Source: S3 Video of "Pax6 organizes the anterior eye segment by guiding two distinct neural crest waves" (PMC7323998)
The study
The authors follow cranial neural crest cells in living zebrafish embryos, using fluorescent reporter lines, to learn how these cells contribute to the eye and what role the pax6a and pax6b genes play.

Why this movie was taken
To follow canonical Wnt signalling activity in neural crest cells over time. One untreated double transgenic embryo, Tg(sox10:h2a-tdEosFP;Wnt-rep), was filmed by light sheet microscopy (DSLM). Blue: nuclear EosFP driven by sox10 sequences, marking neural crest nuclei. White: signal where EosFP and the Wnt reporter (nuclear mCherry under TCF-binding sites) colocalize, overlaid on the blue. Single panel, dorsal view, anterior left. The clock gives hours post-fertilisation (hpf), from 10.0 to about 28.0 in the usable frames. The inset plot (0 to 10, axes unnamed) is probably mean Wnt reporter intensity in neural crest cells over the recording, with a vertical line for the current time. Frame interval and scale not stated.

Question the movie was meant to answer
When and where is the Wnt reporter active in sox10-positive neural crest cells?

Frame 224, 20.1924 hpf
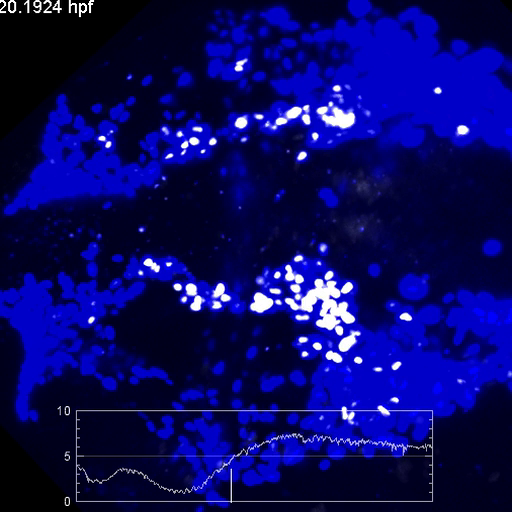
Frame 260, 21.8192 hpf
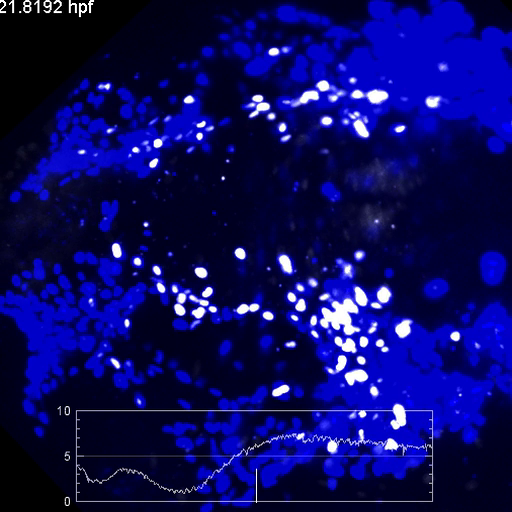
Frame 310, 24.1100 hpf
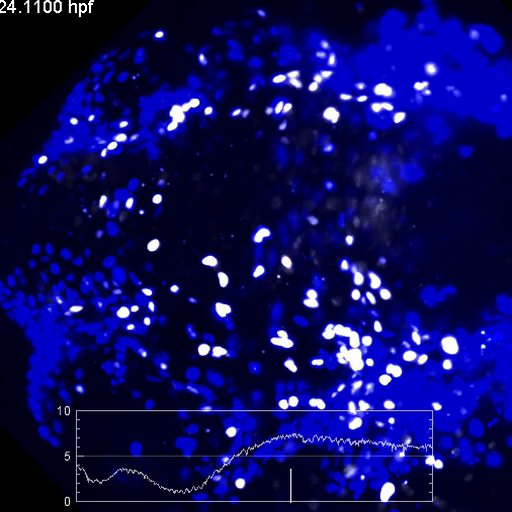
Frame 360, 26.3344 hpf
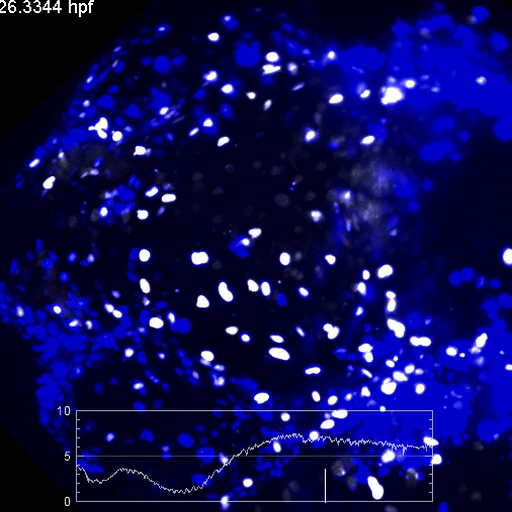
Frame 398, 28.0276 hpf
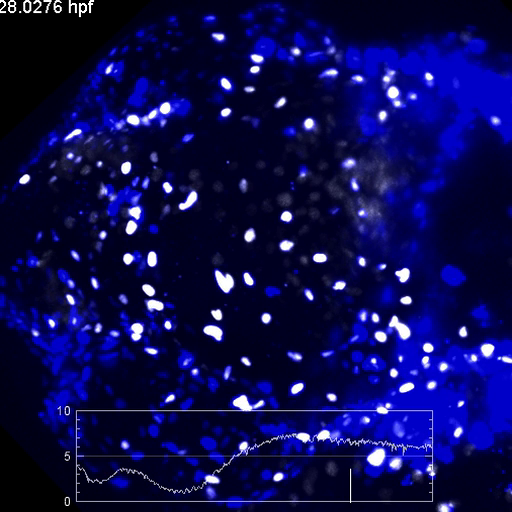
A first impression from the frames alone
Wnt-positive crest may cross the brain along two transverse routes rather than scattering evenly. The notes describe individual dispersal. The sheets suggest structure: from about 24 hpf strong nuclei form a column from the rear group toward the midline at patch level, and by 27.5-28 hpf a second transverse file stands near the front of the brain, with looser cells between. Inference: cells may follow grooves at brain boundaries, such as the midbrain-hindbrain fold, or early meningeal or vascular tracks. The files could also be chance in sparse data.

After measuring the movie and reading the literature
Crest cells reach the midline over the forebrain
In one zebrafish embryo a thin chain of neural crest nuclei reaches the midline over the front of the brain at about 22-24 hours, but counts do not show that cells prefer this path, and a second crossing route farther back is not supported.

Neural crest that will enter the zebrafish eye gathers in clusters beside the forebrain and midbrain and then disperses. The reader suggested that Wnt-positive crest crosses the brain along two transverse routes.

The tests mostly speak against two routes. Against uniform anteroposterior scatter, the two-file pattern is significant in 0 of 10 S3 frames in the medial band and 2 of 10 in a wider one, uncorrected. Both files adjoin dense lateral crest, so plain spreading could give two ridges. Middle-territory motion has no preferred axis, and rear motion only a mild transverse bias, 61% of 59 windows.

Still, something real lies behind the front file. The two main peaks stay at the same levels in 9 of 9 S3 frames from 285 on. S1 Video is the same embryo, matching at 5 of 5 times, with all crest nuclei shown. There a chain reaches from the left anterior group to the midline at about 21.3-23.9 hpf, hours before the reader's time. The file may have looked late because strong reporter signal is found in only about a third of front nuclei until 25 hpf and over half from 26 hpf. It is a crest chain, not a Wnt-specific one.

Reaching is not crossing. Only two automatic front tracks pass y=200 during the chain period, and none passes y=190. Over 21-28 hpf, crossings at y=200 are 3 per 1694 front detections, against 1 per 948 in the middle and 1 per 837 in the rear. The front has more traffic because it has more cells; no preference per cell is shown. Tracks were not hand-corrected.

In one independent embryo, S6, a front line spans the midline at 29.5 hpf, but not at 22-27 hpf, so place is similar by eye and timing is not. S6 shows no rear line.

The source figures partly show this: Fig 3G5 has an unmarked transverse line and S4 Fig E late tracks in the medial gap. The text passages read do not discuss it. The nearest outside paper opened, PMC3916303, reports Wnt-responsive crest mesenchyme at the mouse dorsal forebrain midline.

My reading is medial spread with a short-lived front chain (about 60%). Guidance by brain folds, vessels or meninges is untested. Hand-corrected 3D tracks with a brain outline in several embryos would decide.

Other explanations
(1) Chance plus edge effect: both files adjoin lateral reservoirs. For: 0 of 10 medial S3 frames significant; per-cell crossing rates equal; motion nearly isotropic. Against, front only: visible chain, p 0.014 and 0.036 in S1. About 30% for the front, 70% for the rear.
(2) Two guided routes at brain boundaries. For: stable AP levels, rear 61% transverse windows, brain narrows near the patches in Fig 2E. Against: 1 rear crossing at y=200, 0 at y=210; no rear bridge in S6; no vessel or boundary label. About 8%.
(3) Display or reporter artefact. The chain is in Eos-only S1, so mCherry onset does not create it; projection of cells at different depths is not excluded. About 5% for the front.
(4) Vessels or early meninges as tracks: cannot be tested here.

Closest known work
PMC7323998 (source; opened in passages): same embryo, cluster loosening, single-cell dispersal and Wnt activity reported; midline line visible in Fig 3G5 but undiscussed in passages read.
PMC3916303 (opened in passages), nearest outside paper: in mouse, Wnt-responsive crest-derived mesenchyme lies along the dorsal forebrain midline at E10.5 and needs beta-catenin to expand. Same: Wnt-responsive crest over the dorsal forebrain. Differs: mouse, fixed tissue. Left as new: only the live timing of a front chain reaching the midline in one zebrafish embryo.
Not opened (search results only): PMC7266958, zebrafish periocular mesenchyme; PMC10298279, crest and forebrain meninges review; PMC9266167, juvenile tectal meninges.

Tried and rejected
AP clustering: 0 of 10 medial S3 frames significant. S1 as independent repeat: rejected, same embryo. Midline crossings as proof of a route: rejected, 3/1694 front versus 2/1785 elsewhere at 21-28 hpf. Wnt specificity: not supported. Same timing in S6: not found. Not run: 3D tracking, hand correction, vessel or brain outline, null models with reservoirs. Searches found no zebrafish report of crest crossing the dorsal brain, which is not proof of absence.

